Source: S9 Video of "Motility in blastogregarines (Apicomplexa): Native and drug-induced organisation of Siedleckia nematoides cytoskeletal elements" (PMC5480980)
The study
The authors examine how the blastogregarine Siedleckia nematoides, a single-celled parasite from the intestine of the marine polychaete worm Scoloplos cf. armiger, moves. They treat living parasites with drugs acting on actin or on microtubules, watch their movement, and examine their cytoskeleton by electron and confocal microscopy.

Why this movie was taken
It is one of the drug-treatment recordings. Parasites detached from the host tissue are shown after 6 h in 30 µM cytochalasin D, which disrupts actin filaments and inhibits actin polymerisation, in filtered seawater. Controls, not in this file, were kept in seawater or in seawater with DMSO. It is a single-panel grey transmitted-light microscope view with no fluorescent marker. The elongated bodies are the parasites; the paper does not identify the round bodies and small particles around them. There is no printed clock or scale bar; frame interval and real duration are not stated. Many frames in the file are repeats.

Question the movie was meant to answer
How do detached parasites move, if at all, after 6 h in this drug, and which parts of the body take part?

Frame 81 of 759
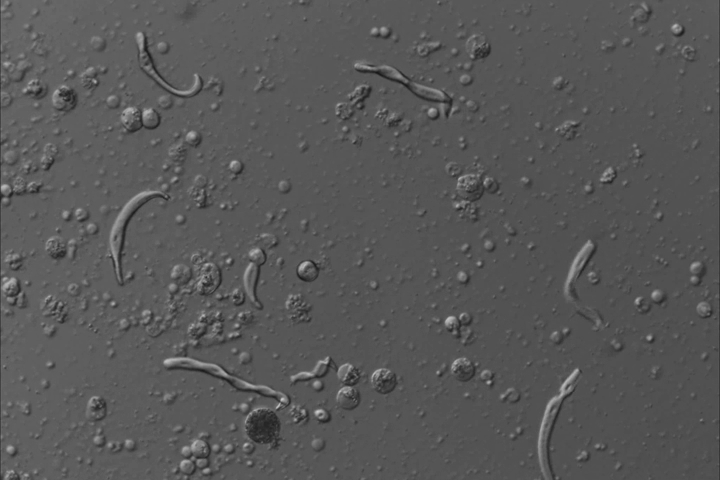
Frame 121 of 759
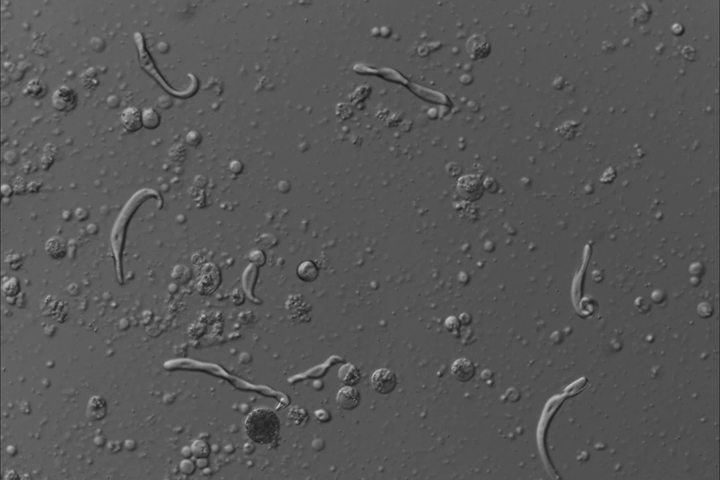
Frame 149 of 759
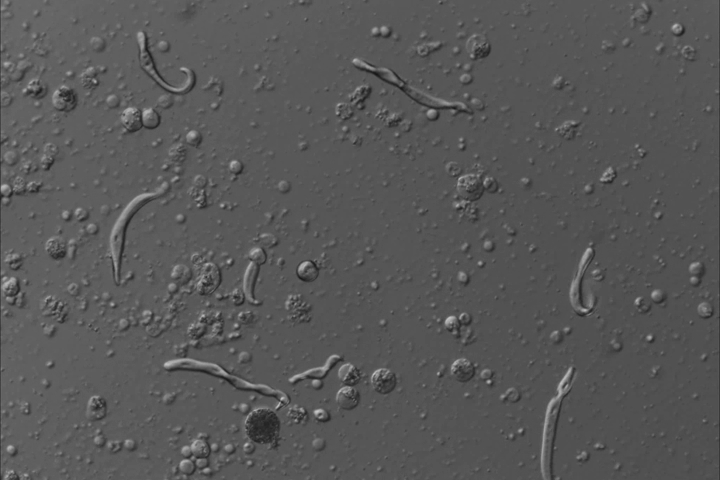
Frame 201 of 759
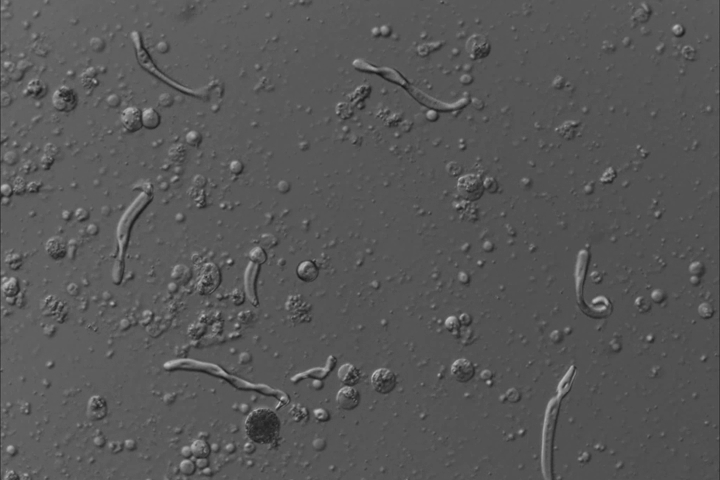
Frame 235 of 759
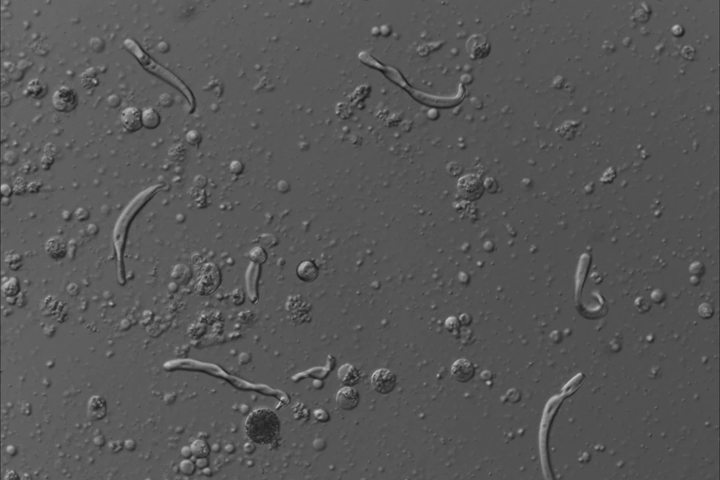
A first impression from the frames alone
The cell opens out of the focal plane but coils within it, giving a non-reciprocal stroke. Frames: during opening the swinging end is blurred (81, 325-331, 411, 497-507, 584-587, 683, 757). At 325-331, 683 and 757 the slower far half also looks soft or flared, so motion blur alone is unlikely. During coiling, both ends are mostly sharp (109, 195, 365, 454, 541, 627, 713). Coiling starts at the tip; opening ends with a sweep of the whole end. Established knowledge: at low Reynolds number, a stroke that retraces its shapes gives no net displacement or rotation whatever its speed. Inference: lifting during opening and staying flat during coiling would break that symmetry, helped by extra drag near the slide, and could explain the steady turning. It also warns that some widening of the far half is defocus rather than roll.

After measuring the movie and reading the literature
Blur during opening is probably mostly speed
One drugged worm-shaped parasite blurs each time it springs open, probably mainly because it moves fast during each camera exposure, and the claim that it lifts while opening but coils flat fails because in four of its nine coils the body crosses over itself.

The claim is that one parasite lifts off the focal plane while opening and lies flat while coiling. Height was not recorded and exposure is not stated, so lifting cannot be excluded directly. What can be asked is whether the pictures need it.

After removing repeats there are about 136 pictures, nine coils and eight complete openings. Parts of the cell smear in all eight openings. Opening pictures are softer than coiling ones, but motion is twice as high and sharpness falls as motion rises (r = -0.61).

The far end at frames 325-331, which the first reader called slow, moves 8-9 px per picture; its profile widens to about 10 px in that direction while its end edge stays sharp. Repeated over all openings, sharpness is lost more along the movement than across it in seven of eight, compared with the preceding coil. Two results count against pure motion blur. Sharpness across the movement also falls in six of eight; and compared with the next open picture the directional loss is clear in only five of eight and reversed in one, so the end also changes shape or rolls. Opening is also softer than coiling at matched motion above 2.7. Projected length does not shrink in the four openings traced. I put motion blur as the main cause at about 70%, with some defocus or roll left open.

Flat coiling is contradicted more plainly: in four of nine coils the tip crosses the body. The paper describes and figures flattened, twisting bodies, and the seawater control folds over itself.

What survives is planar. The tip trails backward in three of four traced openings, five of eight by eye, and not in the single coil traced. This suggests a non-retracing path without lifting, but one traced coil is thin support. In the last five cycles the base turns forward in five of five openings and back in four of five coilings. The cause of the turning is untested. Tip-centred coiling with twist is known in Selenidium.

One lead remains: hooks and rings alternate in nine of nine coils by eye, with partial support from image matching, since the ranges overlap and one opposite-form pair matches best of all. A rolling ribbon bending toward alternate faces would explain it and would bear on the paper's 'prevailing to one side'. It is one cell and untested. Fig 8H shows the same dose at 8 h in fixed cells and says nothing on strokes.

Verdict: the blur is real; the lift-then-flat reading is not supported; low interest.

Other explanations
1. Lifting in opening with flat coiling (first reader): about 5%. For: softer openings, with non-directional loss in 6 of 8. Against: 4 of 9 coils cross the body and no foreshortening in 4 traced openings.
2. Motion blur plus some height change or roll in both phases: about 55%, overlapping with the best explanation. For: the paper describes flattened, twisting bodies and figures a twisted one; S2 shows folded ribbons; non-directional softening. Against: no height measurement.
3. Defocus as the main cause, in both phases: about 20%. For: the matched-motion gap. Against: displacement-wide plateau with a sharp end edge.
4. Encoder blending of pictures: about 5%. Most blurred pictures are continuous fans, not paired ghost outlines.
5. Turning caused by lifting and wall drag: untested; planar lag or contact with debris could also do it.

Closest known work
Nearest opened: PMC5669490 (motility passages): Selenidium archigregarines coil and uncoil quickly with some helical twisting, the anterior end always at the centre of the spiral. Same: tip-centred coil in three dimensions. Differs: other genus, no drug, no comparison of opening with coiling. PMC5480980 (source, opened): same cells, proximal-first bending, twisting, one-sided bending in this drug; no stroke path. PMC6398456 (opened): haptonema coils from the tip and uncoils from the proximal region; differs in being a thin organelle with fast coiling and slow uncoiling. PMC12517402 was not opened (abstract in search only): three-dimensional tip path of Tetrahymena cilia. Left as new: only the trailing tip in opening and the hook-ring alternation, in one cell.

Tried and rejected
Orientation trackers in checks failed on visual check; the a check tracker is off the cell end in early pictures, so early turning values are withdrawn, and so is my earlier figure of 84 degrees. The directional-blur test in a check used the same tracker and gave invalid ratios in the first openings (opening 3 went against the claim); repeated with hand-read ends in a check. Rear-end width by coil type gave no consistent alternation. Image matching of openings to the next coil is confounded by blur. Opening speed and minimum sharpness did not cleanly separate openings after hooks from openings after rings.

